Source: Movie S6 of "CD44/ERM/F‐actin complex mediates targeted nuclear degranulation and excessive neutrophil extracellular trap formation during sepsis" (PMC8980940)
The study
The authors isolate neutrophils from human blood, activate them with PMA, and study granule movement, the actin cytoskeleton, the nucleus and the release of DNA as neutrophil extracellular traps (NETs).

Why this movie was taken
It is the unstimulated control (no PMA) for movies of PMA-treated neutrophils labelled in the same three colours. Nuclear DNA is blue (DAPI), F-actin is red and the cell membrane is green. Live cells were imaged on a confocal microscope at 37°C and 5% CO2. It is a single panel, with blank side bands at the left and right of the frame. No clock or scale bar is visible in the first and last frames. The interval is not stated for this movie; some companion movies were taken every 20 s for 30 min. The file is matched to Movie S6 by its file label only; the frames carry no label, so the treatment is not fully certain.

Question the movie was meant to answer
What do the nucleus, F-actin, cell membrane and cell shape do over time in a neutrophil that has not been stimulated?

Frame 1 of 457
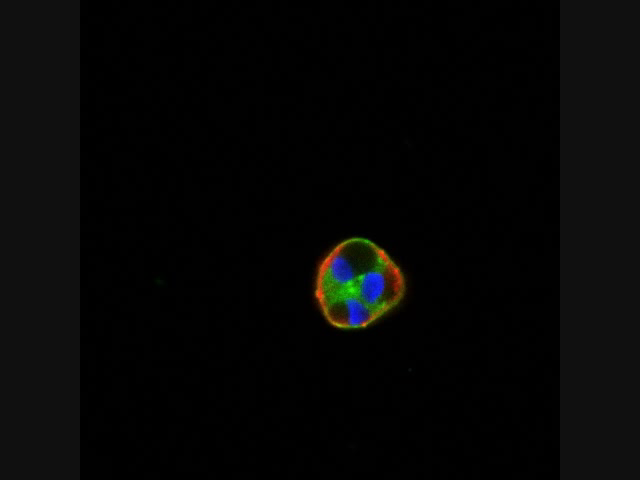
A human neutrophil is a short-lived blood cell built to crawl, engulf and degranulate. Its multilobed nucleus deforms easily, its cytoplasm is packed with granules, and a contractile F-actin cortex beneath the plasma membrane sets its shape. PMA activates protein kinase C directly; in other work this drives oxidant production, actin disassembly, chromatin decondensation and finally membrane rupture with DNA release. This movie asks what the same parts do without that push, assuming the file is the unstimulated control.

At the start the cell looks intact and resting or only mildly active. DAPI fills three compact, separate, smooth-edged lobes, presumably joined by thin strands outside this optical section, and no DNA lies outside them. The membrane label traces a continuous outline and also fills the space between the lobes, most strongly at the centre, probably marking granules and other endomembranes around the centrosome and Golgi. F-actin is confined mainly to the cortex but is uneven, with thick patches along the flanks and little at one rounded edge. Beneath that edge and at two other places, the cytoplasm is nearly free of membrane label. These are probably organelle-excluding bulges, either bleb-like or early pseudopods, though vacuoles are possible; whether they move will help decide.

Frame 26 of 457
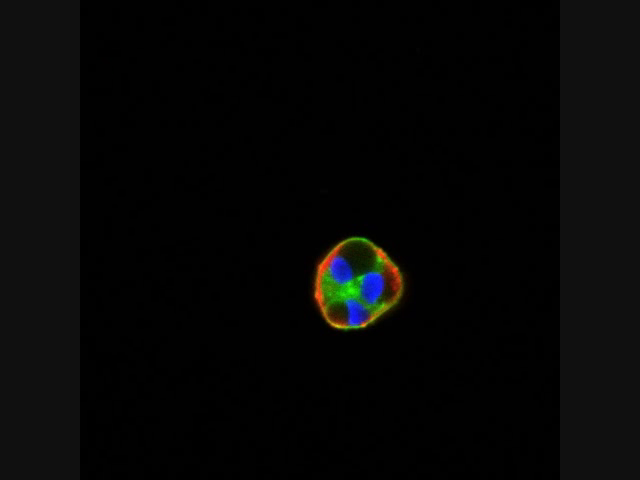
The neutrophil holds its shape and internal layout through this interval: it neither crawls nor extends a pseudopod, and nothing suggests progress toward NET release. The three DAPI-labelled lobes stay compact and separate, the membrane outline remains unbroken, and the F-actin patches keep their places along the flanks. That persistence does not mean the filaments are inert, since actin can turn over within a stable cortex. All three labels brighten slightly, which more probably reflects settling of focus or dye than three simultaneous cell responses.

A faint DAPI-positive body appears once at the far border of the field and is gone by the current frame. It is probably the nucleus of another cell, or loose DNA, drifting through; it lies several cell widths from the neutrophil, whose own lobes are intact, so it is not evidence of DNA release here.

The three organelle-poor regions persist with little movement, so rapidly cycling blebs look less likely, though the unknown acquisition interval limits this. The two smaller regions contain F-actin signal, which fits cytoplasm; the largest is darker and rounder, so a vacuole remains possible there.

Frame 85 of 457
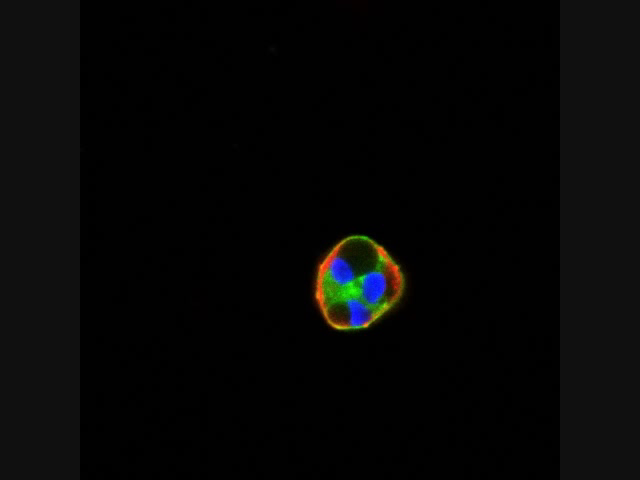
The neutrophil remains quiescent, keeping its nucleus, cortex and cytoplasmic layout nearly unchanged. Its three DAPI-labelled lobes stay separate, with no sign of the merging that advanced chromatin decondensation would produce. DAPI rises by about a fifth in the dimmest lobe, while F-actin and membrane signal rise by about a tenth. Continued DAPI entry is a likely part of this, and brighter lobes look larger, so a small swelling could not be told apart. The F-actin patches persist along the flanks, so the cortex has neither broken down nor polarised into a leading edge and a rear.

The cell bulges outward at the largest organelle-poor region, by about 2% of its length, while the opposite edge hardly moves. This could be slow yielding of an actin-poor stretch of cortex, though a shift in focus remains possible. A faint membrane-labelled line separates this region from the neighbouring nuclear lobe, and a similar line borders the lower region. Both follow the lobe margins, so they are probably nuclear envelope; a closely apposed vacuole membrane would look the same. On its granule-rich side the region has no separate rim that I can resolve, which leaves both granule-free cytoplasm and a vacuole open. Its persistence further weakens the idea of a cycling bleb.

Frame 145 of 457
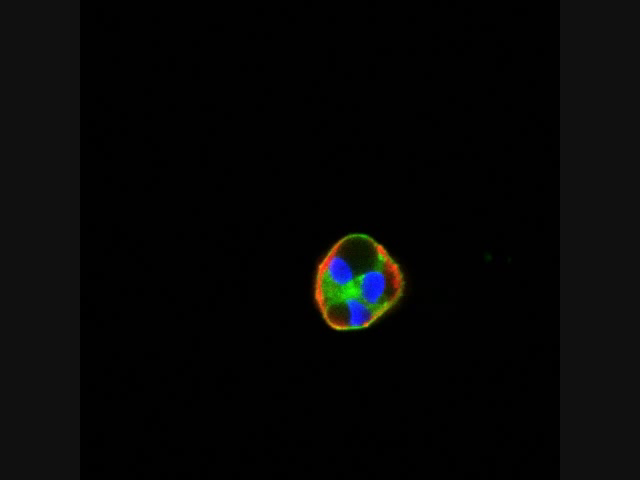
The neutrophil stays quiescent, with its nucleus and cortex both holding. The three DAPI-labelled lobes remain compact and sharply bounded, no DNA lies outside them, and the membrane outline is unbroken. The F-actin patches keep their places along the flanks; their fine texture varies, as expected if filaments turn over, although noise or focus could do the same.

The one possible trend is that the actin-poor edge over the largest organelle-poor region sits very slightly farther out again, while the opposite edge stays put. This repeats the direction of the earlier shift, so slow yielding of a thin cortex to internal pressure is a reasonable guess, but the change is still small enough to be focus drift. The edge recruits no visible F-actin, which argues against a growing pseudopod, where actin would normally assemble behind the advancing membrane. It also shows no retraction, so a cycling bleb remains unlikely.

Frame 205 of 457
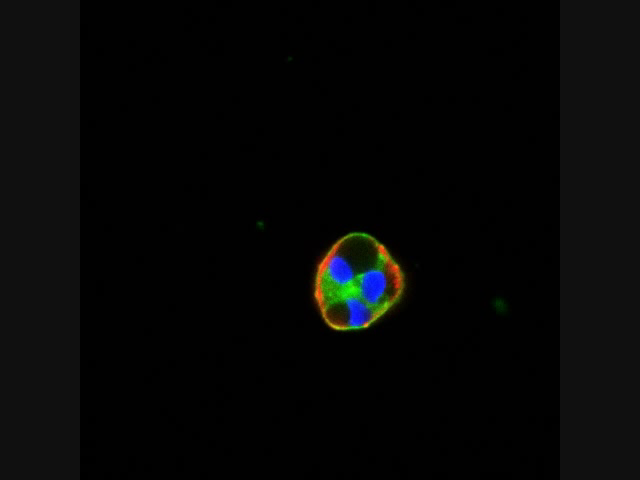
The neutrophil remains quiescent: its three DAPI-labelled lobes stay separate, its membrane outline is unbroken, and the flank F-actin patches keep their places. F-actin signal falls by about 5% over the cell, and in the lower organelle-poor region it also looks fainter, which could be minor filament loss but equally bleaching or a focus shift. The edge over the largest organelle-poor region moves out by about another 1%, making roughly 5% of the cell's length since the start, while the opposite edge moves only about 1%. Each interval adds in the same direction and the region's section grows too. Slow local yielding of the actin-poor cortex is therefore better supported than before, although gradual focus drift could still contribute.

The other event is outside the cell. A membrane-labelled ring, roughly a third of the neutrophil's width, appears briefly at a distance and is gone by the current frame, where only faint membrane-positive specks remain. It shows no detectable DNA or F-actin, so it is probably a floating vesicle, platelet or cell remnant passing through the optical section. A platelet would normally contain F-actin, making a vesicle or remnant likelier if the label reached it. The neutrophil shows no budding and does not visibly react, so nothing points to it as the source.

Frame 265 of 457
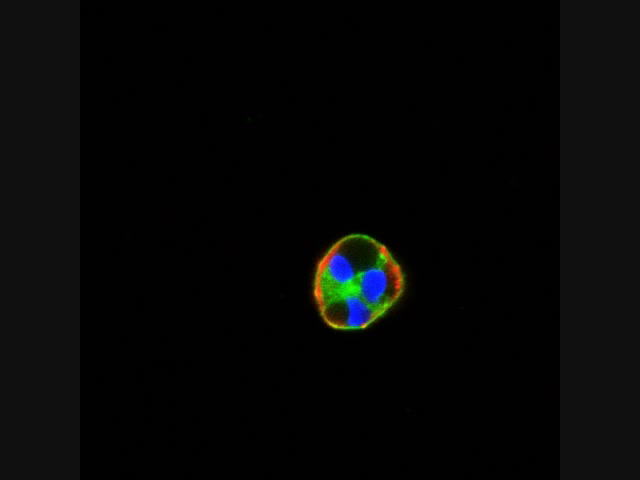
The neutrophil is still quiescent: its three DAPI-labelled lobes stay separate, the membrane outline is unbroken, and F-actin remains concentrated along the same flanks. Its total F-actin signal drifts down by a further 5% or so while membrane label rises by a similar amount, so the actin change is not general dimming; filament loss, probe bleaching or a changed section could each explain it. Nothing indicates polarisation for crawling.

The actin-poor edge over the largest organelle-poor region has stopped creeping outward and now retreats by about 2% of the cell's length, while the opposite edge stays put, and the region's section shrinks by about a tenth. A local bulge that has passed its maximum and begun to subside fits this better than movement of the whole cell, though a slow tilt of the section is possible. The organelle-poor regions still do not fill with membrane-labelled material, so granules and endomembranes remain largely excluded from them.

A few small membrane-labelled fragments and F-actin-positive specks appear briefly away from the cell. They are probably floating debris, since the neutrophil shows no shedding and does not visibly respond to them.

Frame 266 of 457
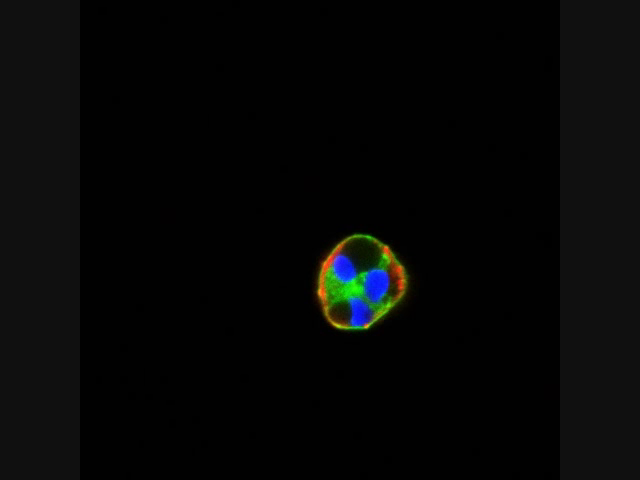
The neutrophil does not change its internal state between these two successive images, but the whole cell moves sideways by about 3% of its width. The three DAPI-labelled lobes, the flank F-actin patches, the organelle-poor regions and the membrane outline move together and nearly keep their spacing, so this is displacement with little deformation; the section is at most 1-2% narrower.

Crawling is an unlikely cause: it would normally involve actin assembly and protrusion at a leading edge with contraction behind, and the cortex shows neither. A stage or image-registration jump, or a passive nudge to a loosely attached cell, is more probable; with no fixed object in view, these cannot be separated. A jump like this also shows that small, sudden changes in edge position are weak evidence for swelling or relaxation unless the cell's shape changes too. The lobes remain separate and the membrane unbroken, with no sign of progress toward NET release.

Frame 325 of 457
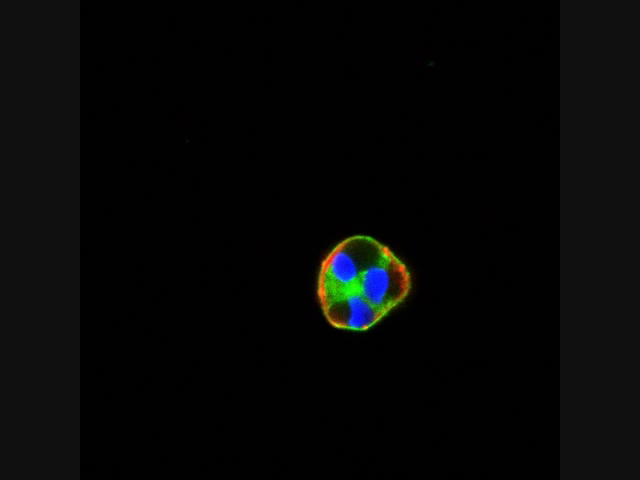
The neutrophil begins to change shape locally: the flank beside one of the smaller organelle-poor regions bulges slowly outward, by roughly 3-5% of the cell's width, while the opposite flank stays put. Unlike the earlier sideways jump, this is gradual and changes the outline, making the corner more pointed, so that region is not as static as I described.

F-actin remains along the bulging edge and faintly within the region behind it, and membrane-labelled granules and endomembranes have not visibly entered. A slow actin-supported protrusion would fit, as would internal pressure pushing out a yielding cortex; F-actin does not clearly strengthen there, so I cannot choose. Meanwhile the largest organelle-poor region keeps shrinking, by about 15% in section.

All three nuclear lobes now look larger in section, together by a tenth or slightly more. The increase is also seen as a wider gap in the membrane label on the side of the bulge and at the lower lobe, so brighter DAPI is not the whole cause; swelling, flattening of the cell or a focus change could all do it. The lobes stay separate and sharp-edged and the membrane is unbroken. The bulge therefore looks like modest cortical remodelling, and the nucleus shows neither merging nor DNA release.

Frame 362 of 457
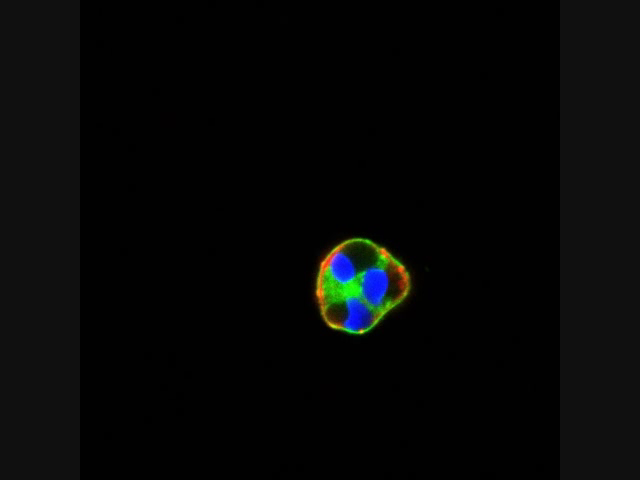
The neutrophil keeps remodelling its outline slowly: the flank between the pointed bulge and the lowermost nuclear lobe changes from nearly straight to slightly concave. The whole cell also drifts a little toward that lobe's side, but drift alone would not bend the membrane inward, so this is real deformation or a slight tilt through the optical section. The bulge itself has stopped advancing, and F-actin along its edge looks patchier rather than stronger, which weakens the idea of an actin-driven pseudopod. The cortex probably yields at the bulge and lobe while the stretch between them is held in, although no F-actin band marks contraction there.

The lobes continue to enlarge in section, the lowermost most, the lobe beside the bulge less and the upper one little. The lowermost lobe curves around the neighbouring organelle-poor region, whose own section has hardly changed, and a clearer membrane-labelled line now marks the border between them. That border could be the nuclear envelope alone or include a vacuole membrane; either way the pliable nucleus is spreading round the region rather than being displaced by its growth. All three DAPI-labelled lobes remain separate and sharp-edged inside an unbroken membrane, so a change of shape or focus remains a simpler reading than chromatin decondensation, but three lobes enlarging together makes slow swelling harder to dismiss.

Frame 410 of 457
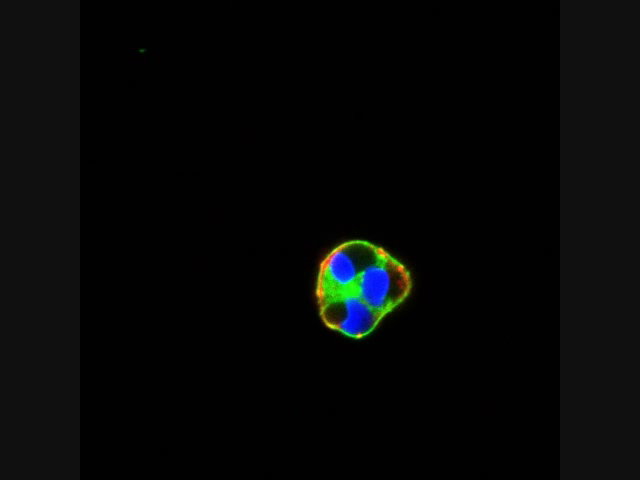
The neutrophil's outline becomes more lobed as its lowermost nuclear lobe and the membrane over it bulge gradually outward. The concavity between this lobe and the pointed bulge deepens, and a shallower dip forms on the lobe's other side. Whole-cell drift continues, but the lower edge moves farther than the upper one, so drift alone cannot explain the shape. The cortex over the lobe carries little F-actin apart from a small spot at its tip, which fits a weakly reinforced stretch yielding to the nucleus rather than a pseudopod, though slow tilt remains possible.

The adjoining organelle-poor region stands out more darkly, mainly because the membrane label around it has brightened, and the lobe curves more tightly around it. This does not decide between a vacuole and a pocket of cytoplasm. The largest organelle-poor region keeps narrowing.

All three lobes enlarge further in section: the lowermost by about a quarter, the lobe beside the bulge by about 15% and the upper one by about 5%. The lowermost lobe's dimmer side has been there since the first frame, so it looks like a sloping edge leaving the optical section rather than new chromatin loosening. The lobes stay separate and sharp-edged and the membrane is unbroken. Slow nuclear swelling, flattening of the cell or tilt could each produce the enlargement.

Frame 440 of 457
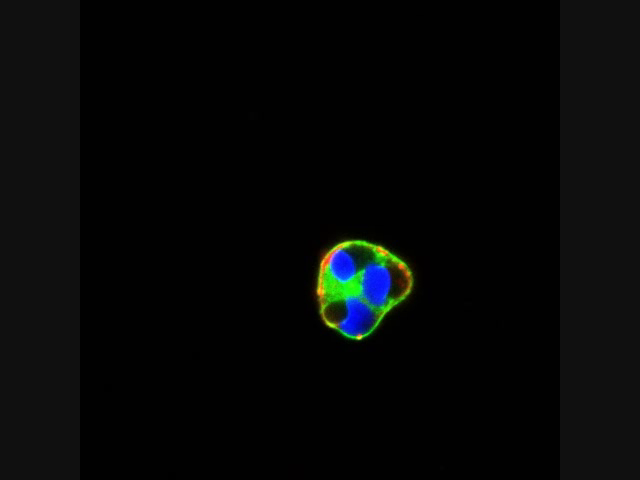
The neutrophil continues the same slow reshaping without polarising. The membrane over the lowermost nuclear lobe edges slightly farther out, still tipped by its small F-actin spot, and the concavity beside it deepens a little. The pointed bulge rounds and extends by about 2% of the cell's width, without any brighter F-actin along its edge. That weakens an actin-driven pseudopod further and favours cortex yielding to pressure, although tilt could contribute.

All three lobes enlarge again in section, by roughly a tenth to a seventh. The upper two crowd the largest organelle-poor region, which narrows markedly as granule-rich cytoplasm also closes in on it. The lobes remain separate and sharp-edged inside an unbroken membrane, and the lowermost keeps its long-standing dim side. A continuing enlargement of every lobe is compatible with slow chromatin or nuclear swelling, but also with the cell flattening; the merging of lobes expected in advanced decondensation is absent.

A membrane-labelled fragment appears beside the lower margin and soon disappears. Similar material was seen away from the cell just before, and the outline shows no loss, so drifting debris is likelier than shedding.

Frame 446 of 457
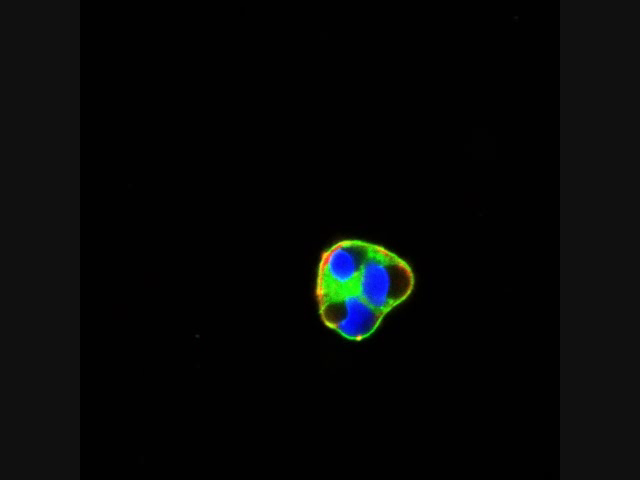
The neutrophil's internal layout changes abruptly from one image to the next, the largest change between successive images in the movie so far. Membrane-labelled material, probably granules and endomembranes, now occupies much of what was left of the largest organelle-poor region, leaving a small dark remnant beside the upper nuclear lobe, and the edge above it flattens. That region had already been shrinking gradually as its bulge subsided, so this step carries on in the same direction but faster. Granules flowing back into fluid cytoplasm as the bulge subsides would fit, and it argues against a sealed vacuole there.

At the pointed bulge, the discrete F-actin spots give way to a smoother rim around a rounder, darker pocket, while the neighbouring lobe looks narrower and taller. So many simultaneous changes suggest a recording gap or a jump in focal plane rather than one rapid cellular response; a recording gap could also explain the earlier sideways jump.

The lower pocket and the F-actin-tipped margin are largely retained. All three DAPI-labelled lobes remain separate inside an unbroken membrane, with no DNA release.

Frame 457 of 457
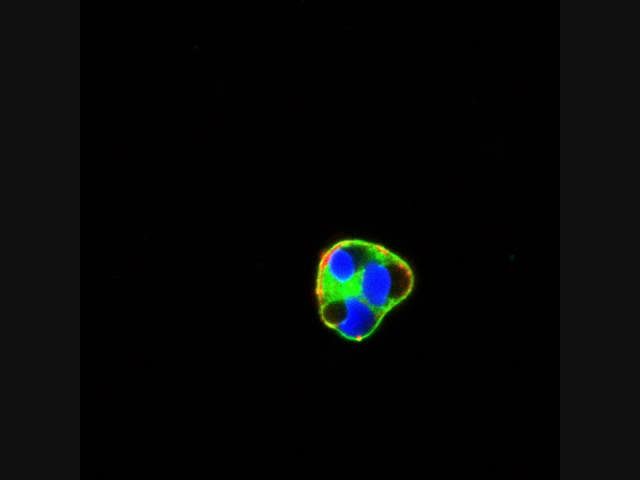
The neutrophil ends the recording intact and without polarising. Membrane-labelled granules and endomembranes still occupy much of the formerly largest organelle-poor region, but its dark remnant has reopened slightly beside the upper lobe. At the pointed bulge, discrete F-actin spots reappear along the rim while its outline barely moves. Because two parts of the abrupt change reverse together, a brief excursion of the focal plane probably explains some of it; the rest continues the slow subsidence of the largest region. The lower pocket is essentially unchanged.

Over the whole movie, this cell reshapes its cortex and rearranges its contents, and its nuclear lobes enlarge in section to roughly twice their starting area, mostly in the last two-fifths of the recording, while staying separate and sharply bounded. Cortical F-actin weakens but persists, and the membrane never visibly ruptures. The lack of lobe fusion, rupture or DNA release fits an unstimulated neutrophil, if the file is correctly matched, but the nucleus and outline are not unchanging.

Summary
A neutrophil keeps its shape with an F-actin cortex beneath the plasma membrane, and packs granules and other endomembranes around a flexible, lobed nucleus. The movie holds each image for about six frames, so its 457 frames contain about 77 images; at the 20 s interval of some companion movies this would be about 26 minutes. From frame 1 to about 200 the layout barely changes, except that the actin-poor edge over the largest organelle-poor region bulges slowly outward by about 5% of the cell's length. That bulge is already subsiding by 265, and the region under it shrinks gradually until the end. At frame 266 the cell shifts sideways by about 3% of its width, probably passively or through a recording jump. From about 300 onward one flank bulges, the membrane over the lowermost lobe moves outward and the outline becomes lobed. At about 446 membrane-labelled material abruptly fills much of what remains of the largest region; this partly reverses by 457, so a focus shift probably contributes.

Comparing the ends, the three lobes roughly double in total section, most of it after about frame 270, while the cell's own section grows by about a sixth. Cortical F-actin rises slightly at first, peaks near frame 90 and then falls by about a fifth, while membrane label nearly doubles. The cell neither polarises nor visibly ruptures.

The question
The movie answers this partly. The nucleus keeps three separate, sharp-edged lobes without visible DNA release, but all of them enlarge in section, clearly by 362. F-actin stays mainly beneath the membrane throughout, with a slow decline. The membrane outline stays continuous. Cell shape is well kept until about 300 and becomes modestly lobed afterward, without a pseudopod or sustained crawling. NET release is not seen. In other work, PMA-treated neutrophils keep a lobed nucleus of constant area at first, then expand their chromatin within minutes until it reaches the membrane (PMC6138659), and lose their segments as the lobes fuse (PMC10418979); this nucleus enlarges gradually and does not fuse. One cell, one optical section, an unstated interval and uncertain file matching limit the answer.

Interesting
First, all three nuclear lobes enlarge while DAPI brightens, until its signal saturates. Brightness alone does not explain it, because the gaps that the lobes leave in the membrane label widen too. In the companion cell treated with cytochalasin B and PMA, DAPI brightness stayed steady and nuclear section rose by only about a tenth, so this is not a general effect of the imaging. DAPI is largely excluded by cells with an intact membrane and is used to test viability (PMC4496231), so rising signal could mean growing permeability or slow loading. I am moderately sure of larger sections, but less sure that volume grows, since flattening or focus could do the same. Z-stacks with an independent viability dye, with and without a PAD4 or oxidase inhibitor, would test it.

Second, cortical F-actin weakens as the outline becomes lobed, so a thinning cortex might yield to the nucleus and internal pressure. The decline begins well before the lobed shape, which fits that order but proves no cause; bleaching or probe loss could produce it. Varying laser exposure and comparing phalloidin staining in fixed cells would separate these; actin stabilisation would test the link to shape.

Third, the organelle-poor regions behave differently: the largest contains almost no F-actin signal, swells and then subsides, while the two smaller ones contain F-actin signal and persist. A passing bulge of granule-free cytoplasm would fit the first, and cytoplasmic pockets would fit the others better than vacuoles. I have low confidence; a fluid-phase tracer, a cytosolic dye and electron microscopy could distinguish them.

